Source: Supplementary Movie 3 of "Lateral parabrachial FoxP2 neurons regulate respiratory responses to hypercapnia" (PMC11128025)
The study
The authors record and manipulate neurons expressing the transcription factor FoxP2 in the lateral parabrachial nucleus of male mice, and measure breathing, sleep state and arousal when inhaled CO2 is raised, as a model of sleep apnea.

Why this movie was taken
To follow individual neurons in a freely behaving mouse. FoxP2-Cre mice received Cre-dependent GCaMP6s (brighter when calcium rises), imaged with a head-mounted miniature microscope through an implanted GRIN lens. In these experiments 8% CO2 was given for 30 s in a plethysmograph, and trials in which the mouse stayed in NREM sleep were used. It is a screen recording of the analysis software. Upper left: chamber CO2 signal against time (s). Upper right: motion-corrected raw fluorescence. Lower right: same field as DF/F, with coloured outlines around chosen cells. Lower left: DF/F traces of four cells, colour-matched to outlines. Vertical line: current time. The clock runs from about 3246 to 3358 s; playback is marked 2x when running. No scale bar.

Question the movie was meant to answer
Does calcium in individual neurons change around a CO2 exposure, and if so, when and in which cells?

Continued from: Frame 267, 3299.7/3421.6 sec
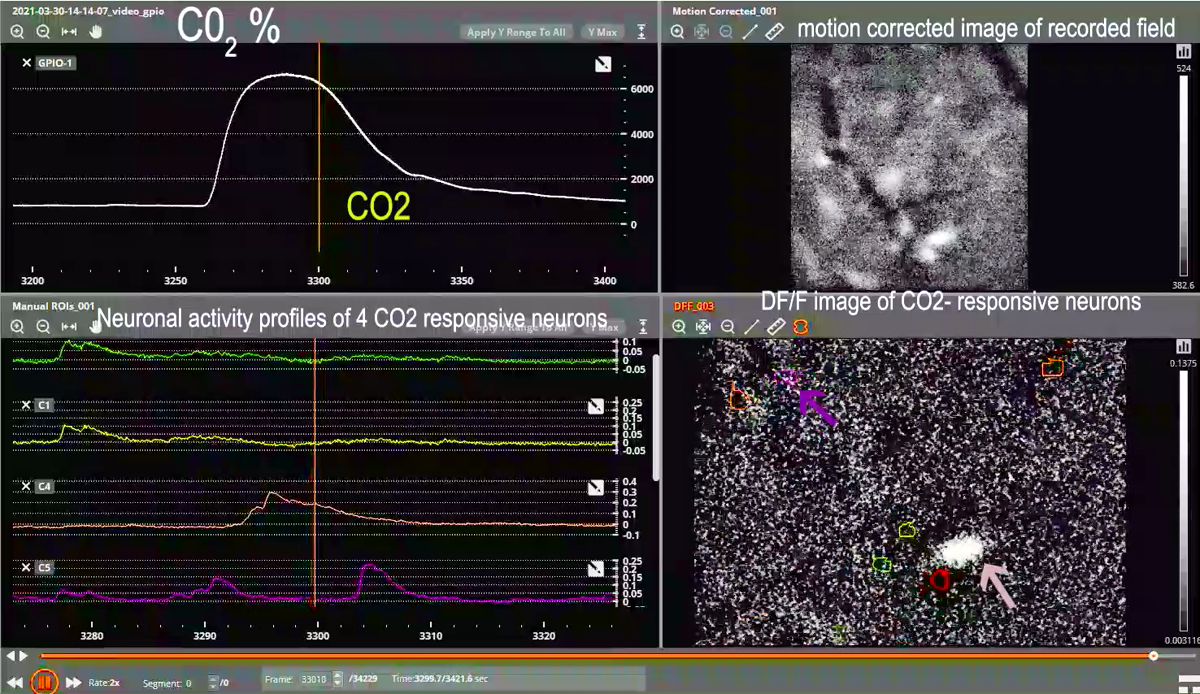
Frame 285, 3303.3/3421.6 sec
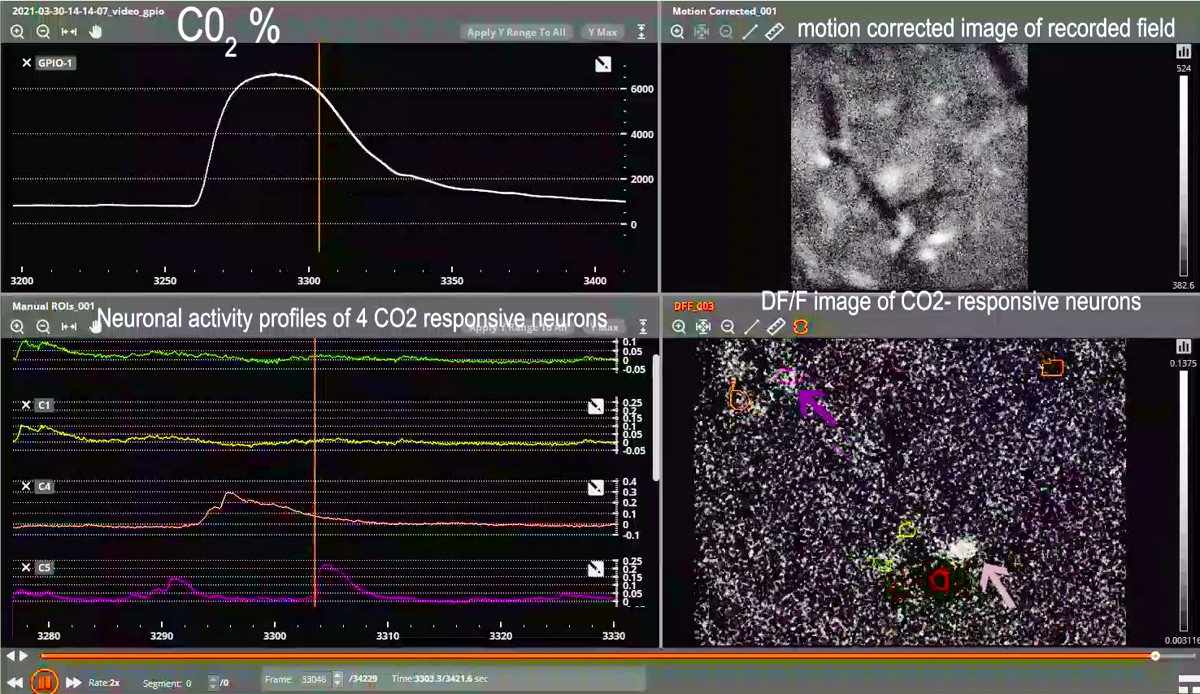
C4 is winding down as C5 starts a second bout. C4's soma dims and shrinks while its trace falls from nearly 0.2 to below 0.1 DF/F in 3.6 s. This is steeper than its earlier gentle sag and closer to C5's previous fade, suggesting that residual firing has largely stopped and GCaMP6s is mainly releasing calcium.

C5 stays quiet until about 3303 s, when its outline begins to brighten and its trace starts a steep rise. The plotted curve continues to about 0.22, larger than its bout at the CO2 crest. The chamber signal has begun to fall but remains far above baseline, and brain CO2 probably lags it, so persisting chemosensory drive could explain this bout; spontaneous or state-related input remains possible.

C1 and its partner remain near baseline. The dark surround of the red-outlined cell deepens again without a burst there, so slight tissue displacement or a focus change may distort the local DF/F.

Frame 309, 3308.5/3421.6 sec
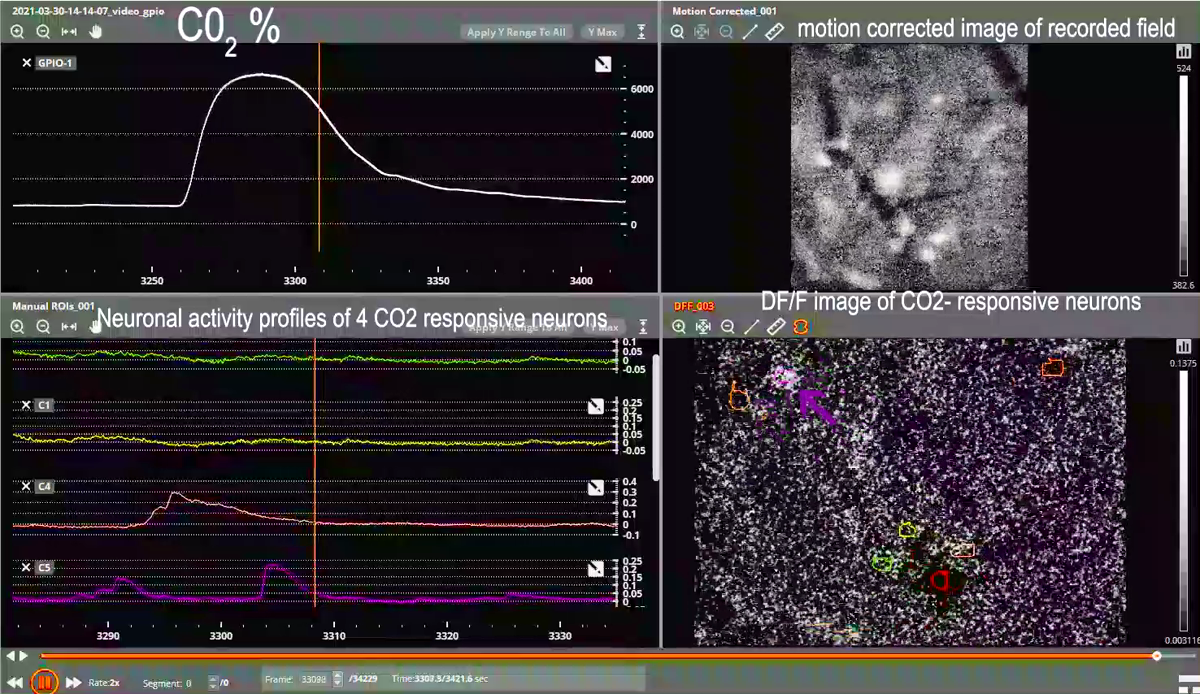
C5 fires its strongest bout yet and then winds down, just as C4's long bout ends. C5's soma saturates the DF/F display within about a second of onset, and its trace jumps to about 0.22, stays near that level for a second or so, then falls steadily to about 0.05 by 3308.5 s, still above its resting level. The crest bout ramped up over several seconds, so this abrupt rise suggests a denser run of spikes, briefly sustained before GCaMP6s releases the calcium. The glow keeps to a compact soma, so this signal is C5's own.

C1 and its partner share a very small rise, about 0.02 DF/F, between roughly 3303 and 3306 s. It again overlaps C5's bout, which hints at weak common input, although so small a change could be chance.

The chamber signal is falling, yet roughly three quarters of its rise remains. C5 therefore neither scales with the gas nor fires until it is gone. Lagging brain CO2, or changing synaptic or sleep-state input, could set this timing.

C4's glow shrinks to a faint remnant and its trace settles near zero. A pale patch along the vessel between C5 and C1 appears during the bout and outlasts its peak, perhaps displaced tissue or an unselected neuron, but C5's soma signal is much stronger.

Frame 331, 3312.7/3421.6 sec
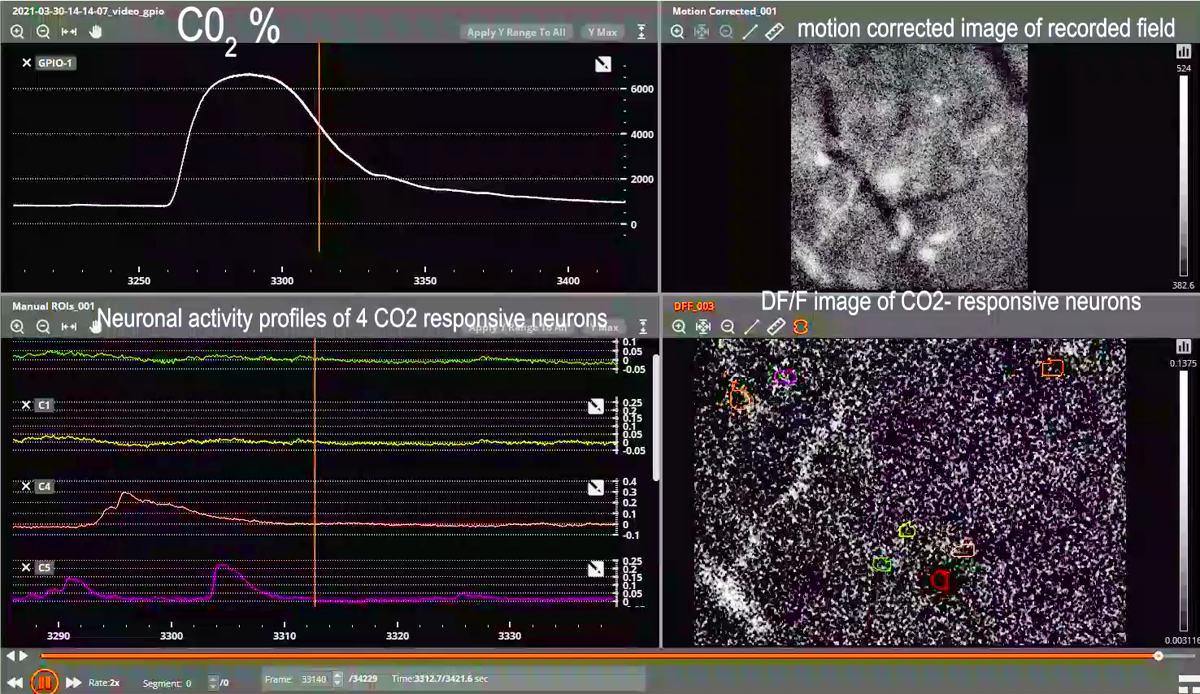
The traced FoxP2 neurons fall almost silent while substantial CO2 remains. C5's last glow fades over the first second or two, as GCaMP6s releases its calcium, and C4 stays at baseline. C1 and its partner give one brief shared bump of about 0.02 DF/F near 3311 to 3312 s, with a weak glow mainly in the partner, then settle. The chamber signal still holds roughly 60% of its rise, above the level at which these cells were silent early in the exposure. Gas level alone therefore does not set firing. Chemosensory drive may be falling or the cells may be adapting, but with such sparse bouts this could also be a chance pause.

The patch beside the outlined cell nearest C5 brightens briefly once more near 3310 s, consistent with an unselected neighbour.

At the end, a long, thin line and a broad band at the field's edge brighten abruptly and together, with a faint line in the raw image too. The vessels do not shift detectably at that moment, so calcium entering a neuron and its process is the better reading; a local focus change cannot be ruled out.

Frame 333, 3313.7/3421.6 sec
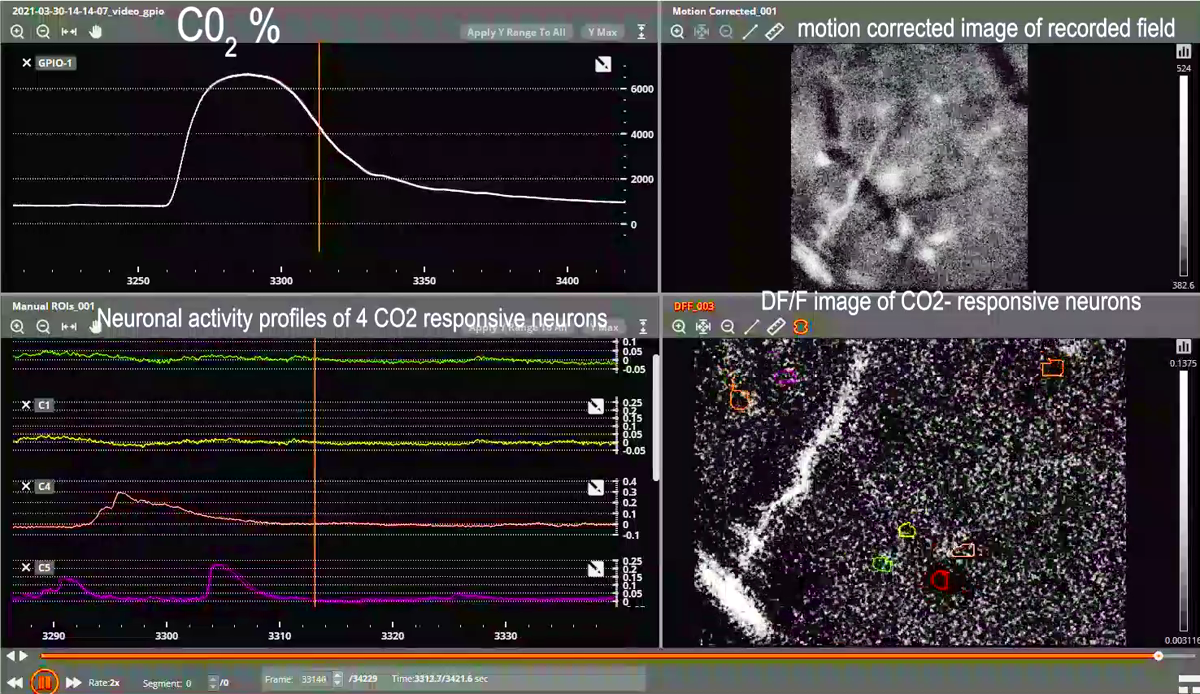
A FoxP2 neuron that was not among the traced cells probably fires strongly here, filling a long process with calcium. Within about a second the thin line at the field's edge goes from patchy to a continuous, slightly bent strand that saturates the DF/F display, and the broad band near its end brightens with it. Both now stand out in the raw image too, while vessels and resting somata stay in place, and the strand crosses a dark vessel instead of following its border.

A calcium-filled dendrite fits this best, with the band probably a soma or stout process cut off by the field's edge. The two start within a few tenths of a second of each other, so they may belong to one cell or to two driven together; a local focus change is not excluded.

C1, its partner, C4 and C5 stay at baseline as CO2 falls through about 60% of its rise. The pause noted earlier therefore probably does not extend to the whole population, though CO2 need not have caused this event.

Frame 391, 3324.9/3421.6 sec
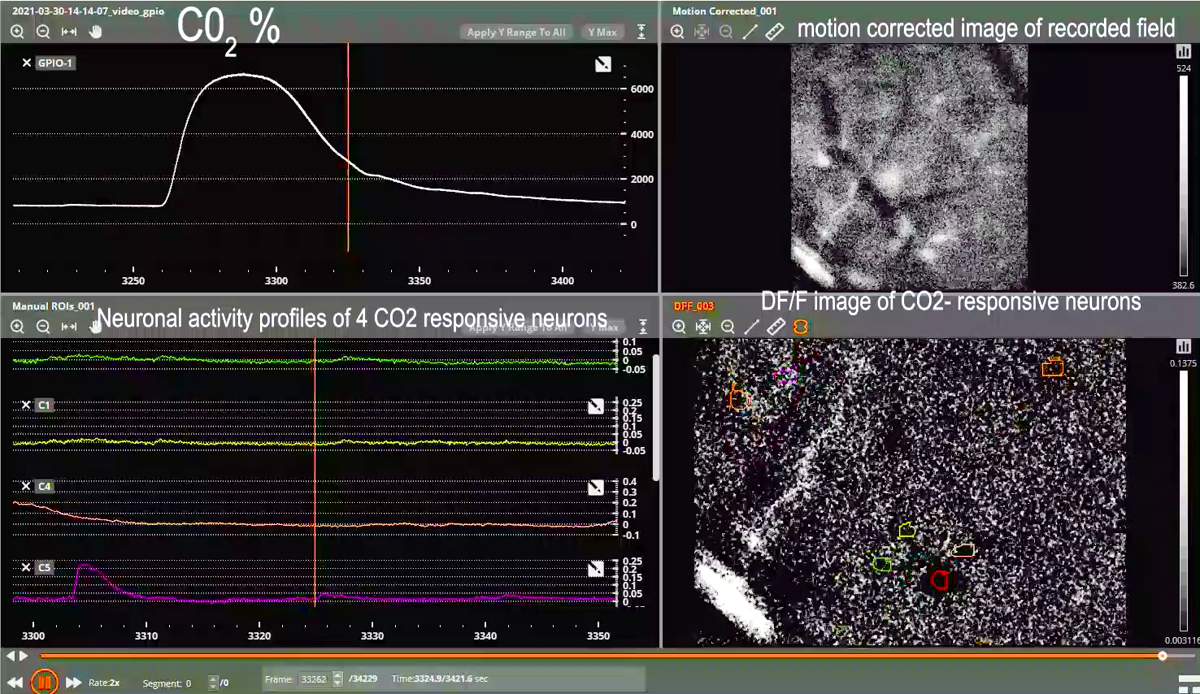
The unselected neuron's process stays active far longer than C5's bouts and about as long as C4's, and its calcium falls unevenly. The thin strand brightens and thickens for another two seconds or so, and a short fork shows near its lower end, as expected of a branching dendrite. It dims to less than half by about 3319 to 3320 s, then brightens again in two smaller waves near 3321 and 3324 s, which suggests renewed runs of spikes. The broad band at the field's edge stays saturated and is still bright in the raw image while the strand weakens.

If both belong to one cell, the thin dendrite may clear calcium faster because it has more membrane per volume. C5's bouts faded within a few seconds, so over 11 s of band signal suggests continued firing, although saturation hides any decline and a lasting focus shift remains possible. The strand's waves fit repeated firing better than a focus shift.

C1, its partner and C4 stay silent as CO2 falls to about a third of its rise. C5's soma begins to brighten faintly at the end, as its trace starts a small bump, no larger than its pre-CO2 ripples and so possibly spontaneous.

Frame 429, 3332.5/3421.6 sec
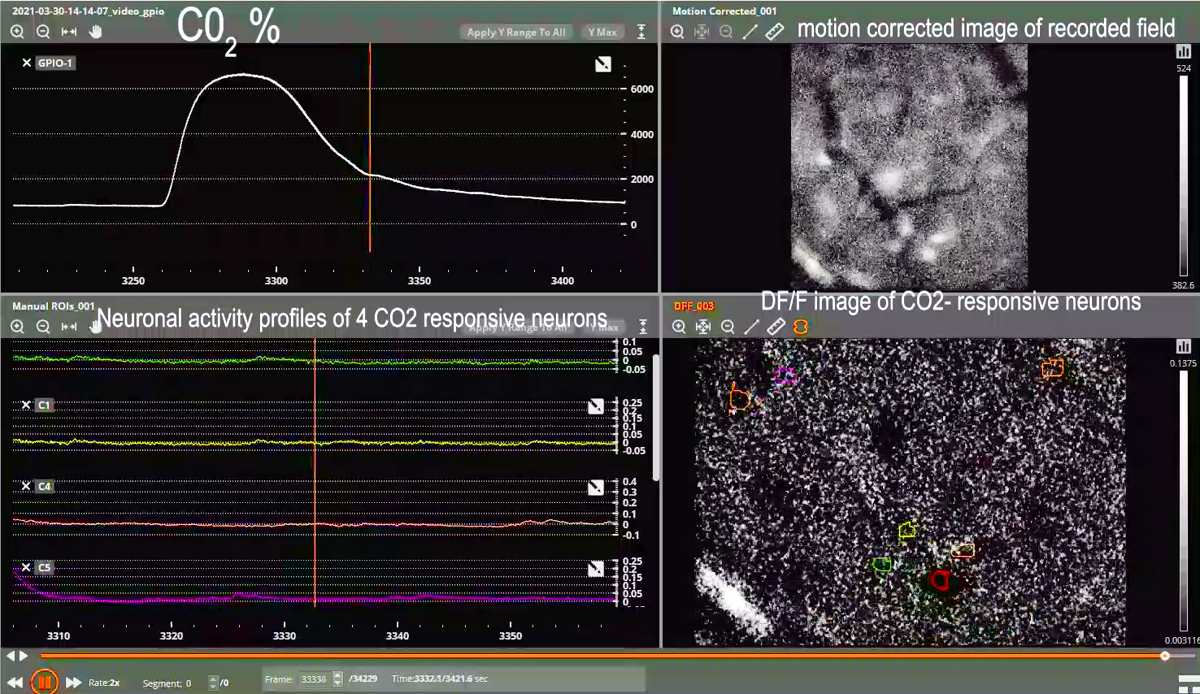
The unselected neuron at the field's edge winds down while the traced FoxP2 neurons show only weak activity. Its thin strand breaks up and is gone by about 3328 to 3329 s, with a spot near its lower end lasting slightly longer. The broad band still saturates the DF/F display at first, but it narrows and dims clearly in the raw image. This decline, hidden earlier by saturation, fits firing tapering off as GCaMP6s releases calcium, with the thicker part clearing last if both belong to one cell.

C5's bump peaks near 0.05 DF/F around 3325 to 3326 s and fades over about four seconds, so it stays close to its pre-CO2 range. C1 and its partner share a still smaller rise near 3327 to 3328 s with faint glow around both, as expected if they are one weakly firing neuron. C4 stays flat, while a compact soma beside it glows from about 3326 to 3329 s, in the same place as the brief glow near 3290 s: an unselected neuron firing a second time.

Chamber CO2 is down to roughly a quarter of its rise. Fading chemosensory drive would explain the lack of strong bouts, but spontaneous pauses look the same.

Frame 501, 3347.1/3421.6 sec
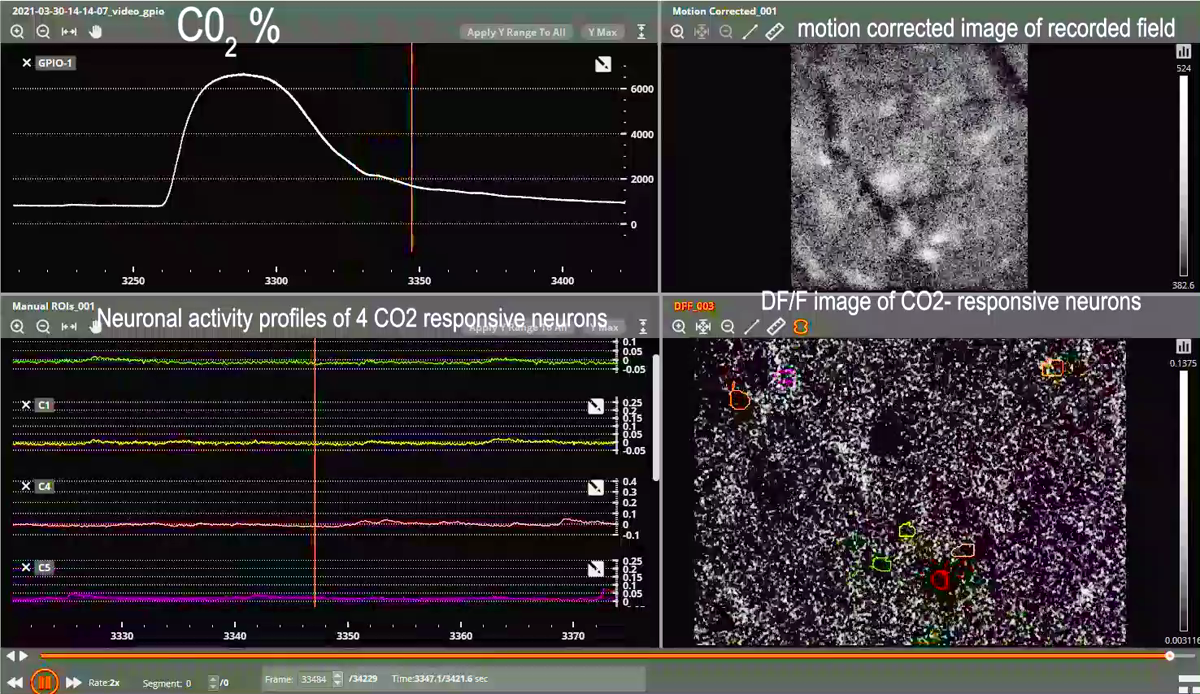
The unselected neuron at the field's edge returns to rest, ending the longest event in the movie. Its broad band is still bright at first, then breaks up and dims over roughly ten seconds until it is nearly lost in the DF/F noise and the raw image, more than 30 s after it appeared. That decline is slower than C5's fades of a few seconds, so firing probably tapered off rather than stopping at once. A large calcium load clearing slowly, or a drifting focus, could look similar. The thin strand does not return.

An outlined but untraced cell, across the field from C5, fires a weak bout in two steps: it starts near 3338 to 3339 s, peaks around 3341.5 s and is back in the noise by about 3344 s. C5 makes a tiny bump near 3342 s, within its pre-CO2 range. C1, its partner and C4 stay flat.

Chamber CO2 has fallen to about 15% of its rise. Sparse, isolated activity resembling the pre-CO2 baseline fits waning chemosensory drive, but one trial cannot separate this from chance.

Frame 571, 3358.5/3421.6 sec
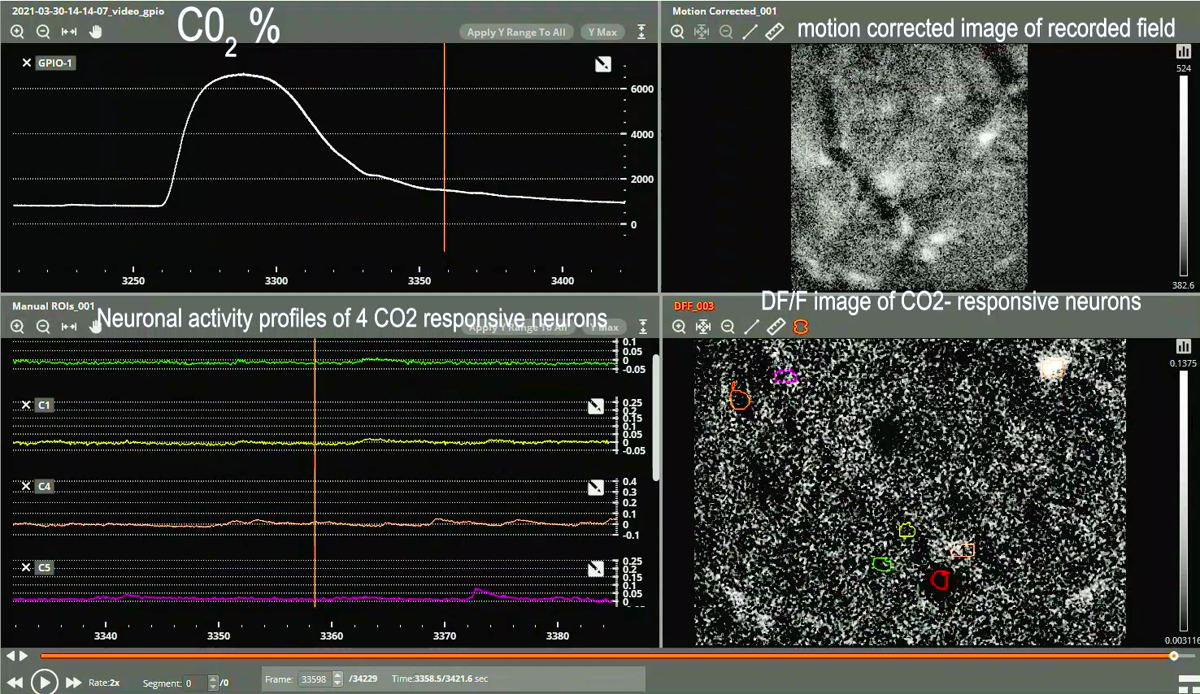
An outlined but untraced FoxP2 neuron, the one across the field from C5 that fired weakly around 3341 s, now fires a strong bout. Apart from a faint flicker near 3354 s its soma is dark until about 3355 s, then fills its outline within roughly a second and remains near display saturation when the movie stops. The raw image brightens there too, while the vessels stay put, which favours calcium entry over movement. The sustained glow suggests continued spiking, though saturation hides any early decline.

The neuron at the field's edge may stir as well: its thin strand and broad band glow again, faintly and together, from about 3356 s. Relighting along the same path supports one cell, but so weak a signal could also come from a slight shift.

Chamber CO2 is then only about 12% of its rise above baseline, so this weakens my earlier link between waning drive and quiet cells. Spontaneous or sleep-state input is plausible; lagging brain CO2 is less so.

C4 makes two small bumps, near 3351.5 and 3353.5 s, with glow in and beside its outline. C1, its partner and C5 stay near baseline, and the curves already plotted ahead rise no higher than about 0.08 DF/F, in C5. The four traced cells' strong bouts all fell between about 3277 and 3308 s, mostly while CO2 was high, but one trial cannot establish cause.

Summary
FoxP2 neurons of the lateral parabrachial region are known from other work to be placed between chemosensory inputs and medullary breathing circuits (PMC6497806); GCaMP6s reports their firing as calcium. Before CO2, the four traced cells were nearly quiet in the movie, with small C5 ripples, but C1 and its partner were still decaying from about 0.06 DF/F at 3220 s, and two other somata burst at about 3248 to 3251 s and 3253 s. Chamber CO2 began rising near 3260 s and crested near 3288 s. C1 and its partner lit up together at about 3277 s with thin processes fanning out, so they are probably one neuron, and most of the signal had decayed by 3282.6 s. C5 fired at about 3291 s, overlapping a weak second rise in the pair, and more strongly at 3304 s. C4 began near 3293 s, peaked at about 0.3 DF/F near 3296 s, together with an unselected soma, and decayed slowly. All four traces were then silent or weakly active as CO2 fell. An unselected process at the field's edge, probably a dendrite, lit up near 3313 s, and its associated band faded only by the late 3340s. Another untraced soma fired from about 3355 s, with CO2 near baseline. The cells thus fired in staggered, partly overlapping bouts, without following gas level.

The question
Partly answered. Calcium does change in individual neurons around the exposure. The four traced cells are near baseline at 3246.2 s; the pair's decaying bout is visible at 3282.6 s and C4's at 3299.7 s, where the traces also show C5's two bouts. Their strong bouts all fall between about 3277 and 3308 s, some 17 to 48 s after chamber CO2 begins rising. That timing fits a delayed CO2 response. However, this is one trial of cells already selected as responsive, two of the four traces probably come from one neuron, and a dendrite crossing C5 contributes to C5's rise near 3277 s. Activity before CO2 and at 3358.5 s shows firing without high chamber CO2. Cause, reliability and the responsive fraction remain unproven, as do links to breathing or sleep, which are not shown.

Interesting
First, recruitment was staggered: the pair's main bout ended while CO2 was still rising, and C4 joined about 16 s after that bout began. C5's first strong bout overlapped a weak second rise in the pair. Shared input with different thresholds, adaptation or inhibition could produce this. The staggering is clear, but whether its order is fixed is unknown. Repeated trials with CO2 steps, blood-gas estimates and breathing recordings would test it.

Second, processes as well as somata carry signal. The pair's branches rose and fell with its two bumps at about 3277 and 3280 s, and the edge process (3313.7 s) and its band stayed bright far longer than any traced soma. This could be dendritic calcium entry during firing. I am fairly confident that these are neurites, less so that edge strand and band are one cell; a focus shift remains possible there. Two-photon imaging with a calcium-insensitive second fluorophore would help, and would also settle whether C1 and its partner are one neuron.

Third, an untraced soma fired strongly at 3358.5 s, with chamber CO2 only about 12% of its rise above baseline. It may follow sleep state, sighs or movement instead of CO2; the study's companion recordings show FoxP2 neurons active during waking movement and during REM sleep. The bout is clear, its cause a guess. Simultaneous EEG, EMG and plethysmography, with air-only trials, would separate these.

